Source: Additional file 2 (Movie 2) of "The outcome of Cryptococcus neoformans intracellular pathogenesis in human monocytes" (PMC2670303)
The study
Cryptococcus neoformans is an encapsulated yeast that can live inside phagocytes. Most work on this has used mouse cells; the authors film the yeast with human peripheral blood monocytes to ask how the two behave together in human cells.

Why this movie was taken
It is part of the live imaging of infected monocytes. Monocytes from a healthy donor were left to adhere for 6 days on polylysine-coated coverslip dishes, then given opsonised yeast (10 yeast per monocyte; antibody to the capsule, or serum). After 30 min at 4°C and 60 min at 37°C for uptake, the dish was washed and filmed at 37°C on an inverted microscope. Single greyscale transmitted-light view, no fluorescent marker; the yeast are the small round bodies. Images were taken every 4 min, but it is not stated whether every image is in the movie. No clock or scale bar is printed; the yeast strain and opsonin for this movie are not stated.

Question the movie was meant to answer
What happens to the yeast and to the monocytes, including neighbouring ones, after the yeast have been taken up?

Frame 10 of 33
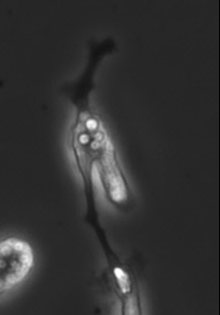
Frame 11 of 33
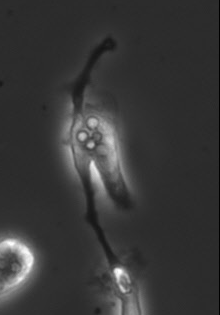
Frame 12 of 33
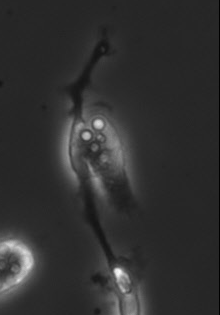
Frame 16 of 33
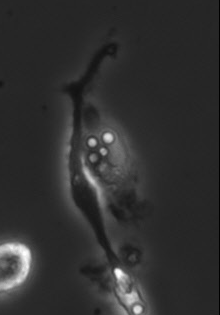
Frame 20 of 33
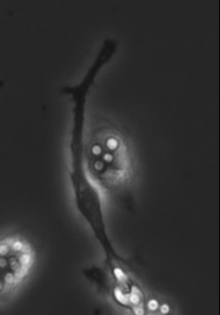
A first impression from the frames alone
The cluster turns as one body by tens of degrees, then partly turns back. Seen, by eye: the line joining the front and far-side yeast and the line joining the other two turn together, in the same sense and by similar amounts, through frame 16. Both then turn back between about 20 and 28, while spacing changes little. Four independently moving phagosomes should not keep their mutual orientation through a change of cell. Inference: the yeast share one vacuole, are tied by capsule material or a cytoskeletal cage, or are embedded in a stiff plug of cytoplasm. The turn could be shear between the withdrawing donor and the anchored recipient, and the return could be elastic recoil or recentring on the microtubule array.

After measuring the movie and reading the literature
Four yeast change cells as one turning cluster
In one filmed transfer, four yeast passed from one human monocyte to another, regained nearly the same arrangement turned by about 50 degrees, then swung about halfway back, as if they were one object rather than four separate ones.

What binds the yeast, and what turns them, cannot be tested here: there is one transfer, one optical plane and no membrane or cytoskeletal label. The movement itself can be measured.

A monocyte holding four yeast is met by a rounded neighbour, and within a few frames the yeast are in the neighbour. Tracking all four through all 33 frames confirms the reader's turn. From frame 10 to 16, about 24 minutes on the Figure 3 clock, the cluster turns 48 degrees clockwise; from 21 to 28 it returns 32 degrees; from 28 to 33 it goes clockwise again by 14, a phase the reader missed. All six joining lines agree in direction each time.

'Spacing changes little' holds only after transfer, where 20 of 20 steps fit a rigid motion to 0.6 pixel or better. During the handover the cluster is squeezed by up to a fifth and more in some distances, then recovers. The telling comparison is before with after: donor frames 3-6 match frame 16 to under 0.4 pixel after a turn of about 50 degrees. Leaving out any yeast, the other three predict it to within a pixel.

In this event, then, the yeast most likely crossed as a unit; one-by-one release and re-uptake would hardly rebuild the pattern. A shared phagosome is natural, since cryptococcal phagosomes fuse in a related system and Figure 2 shows several yeast inside one stained rim in another monocyte. Touching capsules or a transferred plug of cytoplasm fit as well. Three bystander yeast also kept their pattern for five intervals, so rigidity alone is ordinary.

Recoil on release is disfavoured: the return starts before the donor process collapses. Step by step, nearby cytoplasm turns about half as much as the cluster, and synthetic frames show that yeast halos do not create this with the 10-pixel mask. Against it, rotation summed over 20-28 was not recovered, wide masks were unstable, and a fifth body followed only roughly. Stirring of the recipient's interior is therefore a lead, about even odds. Shear may explain the first turn; microtubule recentring is untested.

The paper reports the transfer as fusion and prints these frames in Figure 3 without comment on rotation. The nearest opened work is phagosome transfer between phagocytes. What is left as new is one measured case of kept geometry and a back-and-forth turn. A membrane label in further transfers would decide.

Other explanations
1. Four separate phagosomes held in stiff or crowded cytoplasm, or a transferred cytoplasm plug. For: cytoplasm partly co-turns; edge-cell yeast keep their places (3 of 3). Against: the pattern survives crossing between cells. 25%.

2. Elastic recoil on donor release as cause of the return. Against: the return begins at 21-22; donor tip still at y 41-47 to frame 24, 52 at 25, collapsing to 68-95 at 26-27. The cluster then turns clockwise again. Cortical tension before release was not measured. 10%.

3. Shear by the donor during entry, first turn only. For: coincides with the squeeze and with the cluster being drawn right and down. No force measured. 45%.

4. Recentring on the microtubule array. No marker; cannot be tested. 20%.

5. Tilt, drift, focus or swapped labels. Against: distances recovered, steady specks, permutation, mirror and jitter tests. Tilt cannot be measured in one plane and could add to the squeeze at 7-12. 5%.

6. One-by-one release and re-uptake. Against: geometry regained. Release and uptake of an intact clump is not excluded. 5% for the one-by-one form.

Rivals 2-4 may act in sequence and need not sum to 100.

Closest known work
Searched passages opened in each. Nearest:

- PMC6746390: neutrophil-to-macrophage shuttling carries the donor phagosome membrane, with 2-3 spores sometimes moved together or in quick succession. Same: intact compartment transfer. Differs: other fungi and cells; no cargo geometry or rotation in passages read.
- PMC2535564: Cryptococcus phagosomes fuse into one that stays whole at cell division. Same: one unit. Differs: division, not transfer; J774 cells.
- PMC1976318: lateral transfer in human macrophages within about 10 min. No arrangement or rotation in passages read.
- PMC1988836: actin-dependent transfer in mouse cells. No rotation in passages read.
- PMC9302974: transfer as sequential exit and uptake; a differing model.
- PMC9512794: single bead phagosomes rotate between translational segments; not clusters or transfer.
- PMC4786427: opened, search words not matched; abstract only, bacteria transferred between cells.

Left as new: a measured before/after geometry and back-and-forth turn for one multi-yeast transfer.

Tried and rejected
Recoil on donor release: against, by timing. Label swaps and mirror: rejected (15, 32). Drift: rejected (12). Halo leakage as sole cause of cytoplasm co-turning: rejected for 10 px masks, partly true for 7.5 px (38). Failed or unusable: released yeast as a control (residuals up to 6 px); four-yeast edge-cell tracking (residuals 1.8-4.5 px in later steps through blur, second part crashed), so only three clear yeast in frames 1 and 6 were used; net cytoplasm rotation over several frames (mostly near 0, against the reading); 12 px masks (unstable). A fifth round body, perhaps nucleus or yeast, follows the turn only roughly (13->16 turned 11 deg against 20; 16->28 -32 against -28; 28->33 +3 against +14; errors 3.7-6.1 px), so it is not proof. Membrane and microtubule tests cannot be run on this movie.

